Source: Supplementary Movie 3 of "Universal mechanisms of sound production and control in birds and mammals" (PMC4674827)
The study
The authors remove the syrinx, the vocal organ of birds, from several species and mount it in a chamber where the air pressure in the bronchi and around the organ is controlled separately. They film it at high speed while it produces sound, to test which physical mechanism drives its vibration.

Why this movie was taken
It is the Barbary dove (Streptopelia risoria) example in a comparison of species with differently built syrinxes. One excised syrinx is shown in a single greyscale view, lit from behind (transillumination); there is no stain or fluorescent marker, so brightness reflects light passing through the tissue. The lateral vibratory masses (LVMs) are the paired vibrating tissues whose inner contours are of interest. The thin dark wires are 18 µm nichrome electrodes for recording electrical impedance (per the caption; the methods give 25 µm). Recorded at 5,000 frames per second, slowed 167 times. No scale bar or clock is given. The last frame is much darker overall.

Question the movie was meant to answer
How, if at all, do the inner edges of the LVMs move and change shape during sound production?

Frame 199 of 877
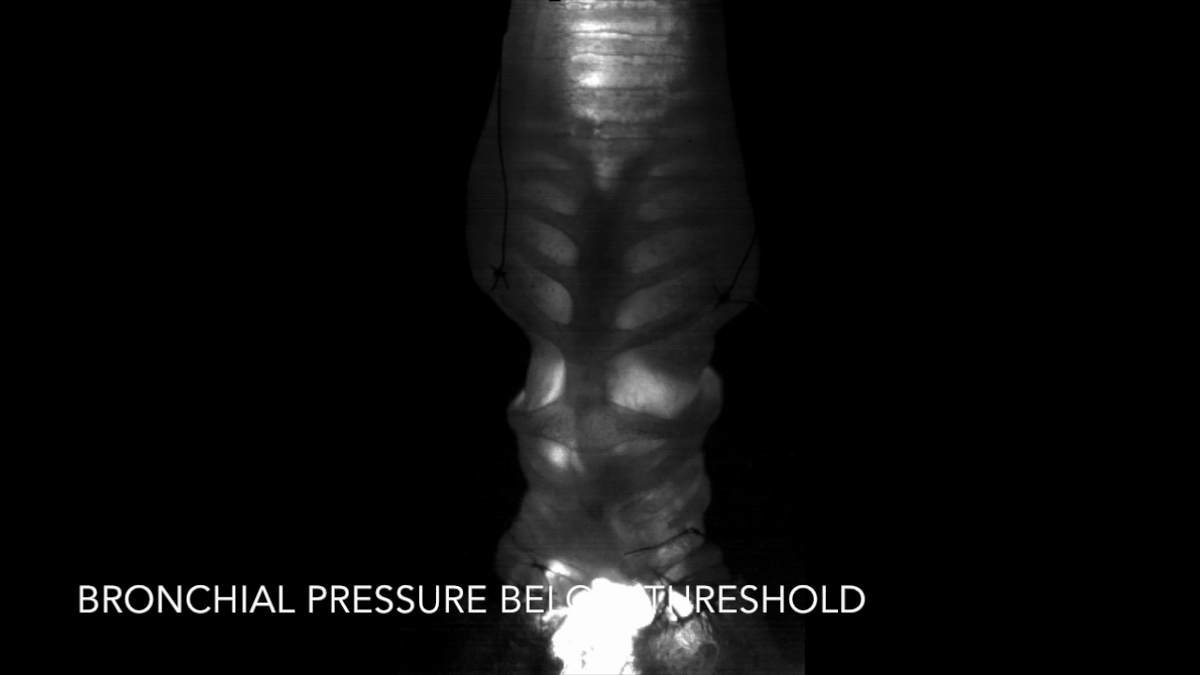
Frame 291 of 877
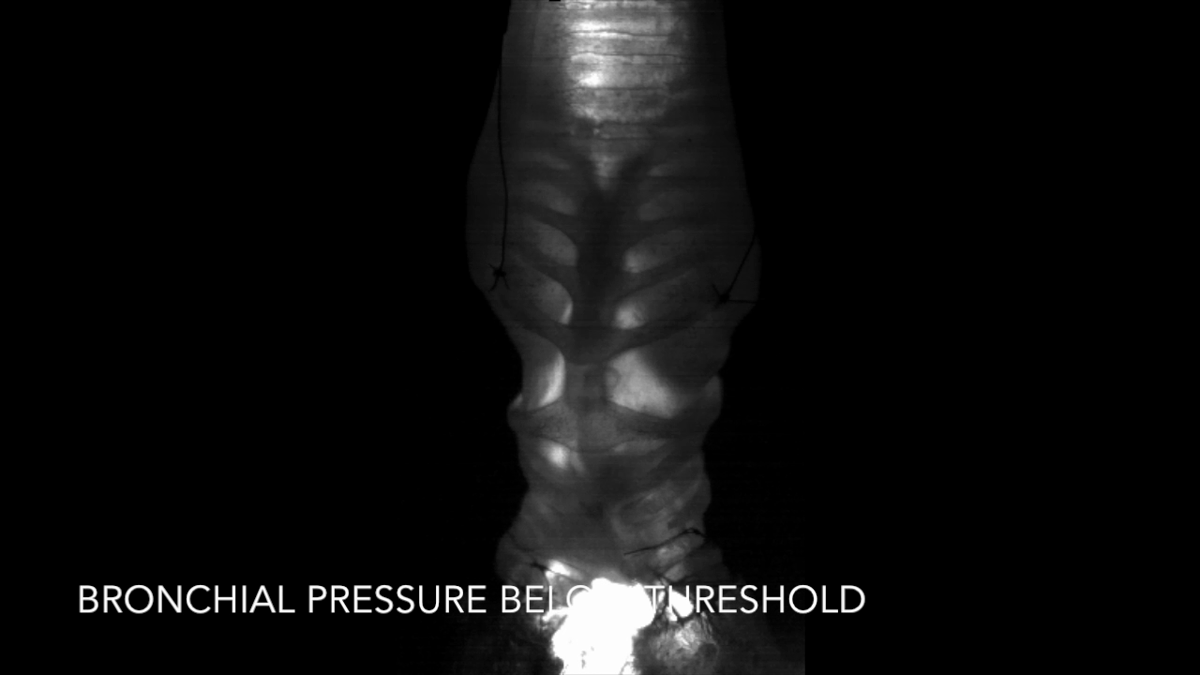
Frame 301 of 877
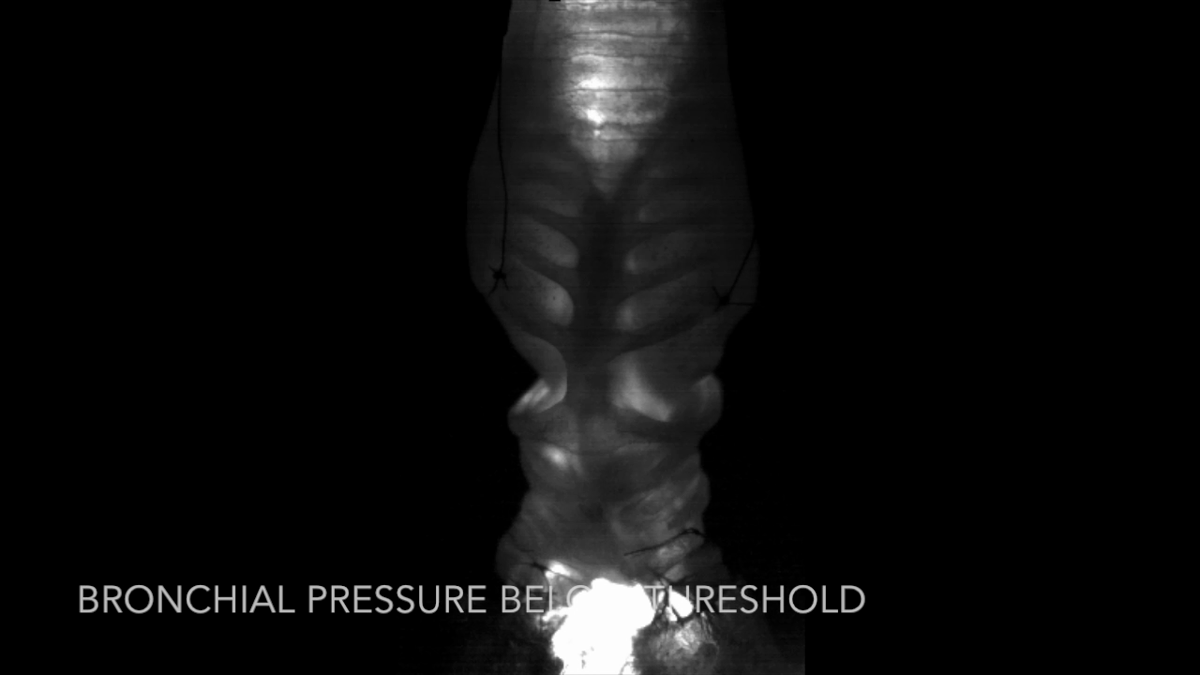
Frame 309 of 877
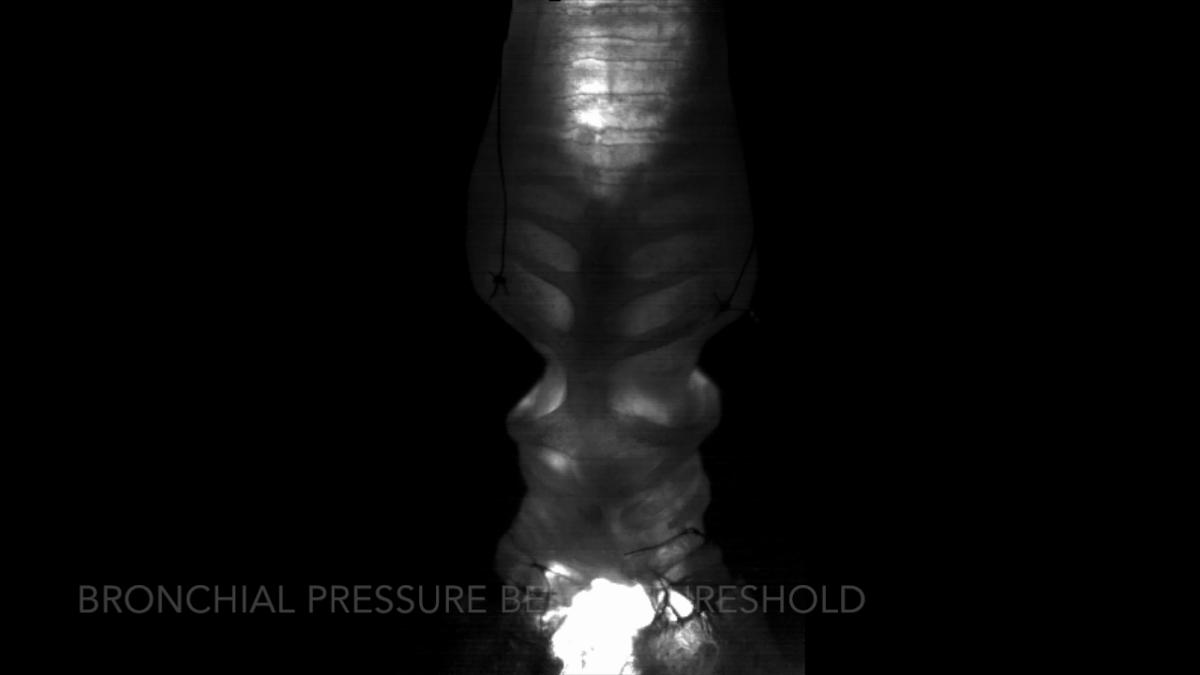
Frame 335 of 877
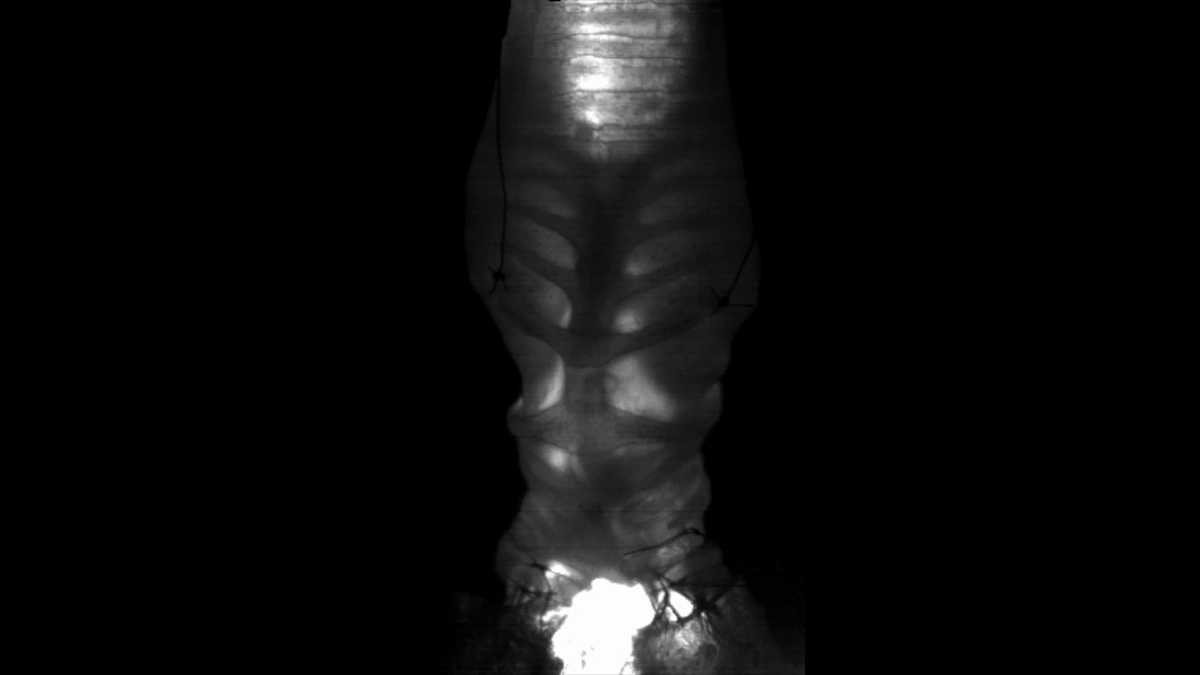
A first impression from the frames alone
Onset is abrupt: slow creep leads straight into a full-sized event, with no growing small oscillation. Seen: the LVMs part slowly and with increasing speed up to about frame 291, then the first fast event already has bar-by-bar gaps, a V in the lower trachea and deep waist collapse. No small oscillation visibly grows beforehand, and later full waves lapse. Known: a soft (supercritical Hopf) onset builds from small amplitude, whereas subcritical or relaxation-type onsets start large and can show hysteresis. Inference: the dove syrinx may work near onset like a load-and-release valve that fires once inflation passes a tipping point. The opening of sealed or sticky edges could look the same.

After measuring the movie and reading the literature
Dove voice organ starts with one full-sized pop
In the single dove onset filmed, the closed syrinx bulged open faster and faster with no visible trembling and then burst into one roughly full-sized cycle; why it tips over was not tested.

What cannot be tested comes first: this clip has no pressure, flow, sound or offset, so hysteresis, adhesion and bifurcation type stay open. What can be tested is the motion, in one onset of one dove syrinx.

The first reader's observation holds. Over about 30 ms the waist widens smoothly, faster and faster, by nearly 40 px. Light appears first in the lowest gap between cartilage bars and then higher. No oscillation goes with it: adding artificial growing oscillations shows that about 1 px, or 4% of a cycle, would have been noticed, and a tissue-wide spectrum that sees the later rhythm finds none before. Then the gaps peak from caudal to cranial and the waist drops 51 px. Against the 9 later major events, the first has brighter gaps than all 9, a mid-ranking waist drop (5 larger, 4 smaller) and a smaller brightening of the tracheal V than all 9. 'Full-sized' is therefore right for the LVMs and waist, slightly generous for the cranial end. The next intervals are 46, 86 and 132 frames; the rhythm of 38-56 frames starts at 559.

The simplest biology is a closed valve wedged open from below that runs away, vents and falls into the usual travelling-wave cycle. The bronchi do not visibly swell, which suggests, without proof, nearly constant load. Smooth creep argues against a soft Hopf start and also against the subcritical Hopf that the reader named, since both should ring. A SNIC-like load-and-release fits the size and the early pauses, but the resting state lies off the later cycle until about frame 270 and the expected passage law fits worse. Peeling of wet edges explains an off-cycle start equally well.

Among 5 other movies, 4 have no usable onset. The cockatiel clip grows gradually over many cycles, so gradual onset is visible when present. One clip each supports no species rule.

All seven data figures, the supplement text and the Methods were examined. Only Fig. 6b concerns the dove, and it maps pitch. Onset is shown in the movie but not analysed in what I read. Human closed-glottis onset by pressure imbalance is the nearest published kind, and SNIC birth in songbird models the nearest theory. What is new is a measured dove instance, whose cause needs up-and-down ramps with synchronised video.

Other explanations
1. Supercritical Hopf from rest: needs growing small cycles. None above ~1 px amplitude; growth below that floor for a cycle or two is not excluded. About 5%.
2. Subcritical Hopf (the reader's named option): departure should ring unless kicked or heavily damped; creep is smooth. Hysteresis test cannot be run. About 10%.
3. SNIC-like load-and-release: for: near-full first size, slow first passage, long early intervals, repetition ~111 Hz against 400-500 Hz contours in Fig. 6b. Against: resting state lies off the later cycle until ~frame 270, hyperbolic passage law fits worse; a drifting pressure could explain both. About 20%.
4. Adhesion or wet-seal peeling, first opening only: fits slow peel then pop and an off-cycle start, and brighter first gaps. Humidified air argues against drying, not against capillary adhesion. Needs the pre-wetting test, not available. About 35%, overlaps the best explanation.
5. Imposed pressure step: controller responds in 1 ms; bronchi do not widen. About 10%.
6. Editing, exposure or repeated frames: fade-in ends by 137, reference tissue flat at 58 to 290, no repeated stored frames. About 1%.
Percentages for 3 and 4 are ways in which the best explanation might work.

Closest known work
Nearest opened: PMC11851932 (passages), human voice onset review. Same: vibration can start from a closed glottis when subglottic pressure overcomes resistance, with fewer cycles to steady state. Differs: larynx, muscular adduction, amplitude said to increase progressively even then. Left as new: a measured closed-start onset in a dove syrinx with smooth accelerating creep and a near-full first event (1 onset).
PMC3386162 (passages), songbird syrinx model: oscillation born by Hopf at zero amplitude or by SNIC at finite amplitude and long period. Differs: model, no imaged onset.
PMC6366696 (passages): phonation threshold pressure; no onset kinematics in passages read.
PMC7979720: seen in search only, not opened.
Earlier dove-syrinx modelling is a lead from memory; not found by search.

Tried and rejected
Results against my reading: the resting state is off the later cycle, which weakens SNIC; the V maximum of the first event is lower than 9 of 9 later ones; the hyperbolic law fits worse, and the e-fold depends on the drift term; the earlier 'under 1%' precursor limit was too tight and is replaced by the injection floor of ~4%. My statement that loading retraces later cycles holds only in the gap 1-gap 2 plane by eye and only late in the creep.
Discarded: row-230 width, 8 px noise; first crops missed half the organ; cockatiel first component was caption fade, remeasured with a tighter crop, with fast cycles near the stride-2 limit so only the envelope is used; automatic peaks for event 789. Literature limited to open papers.

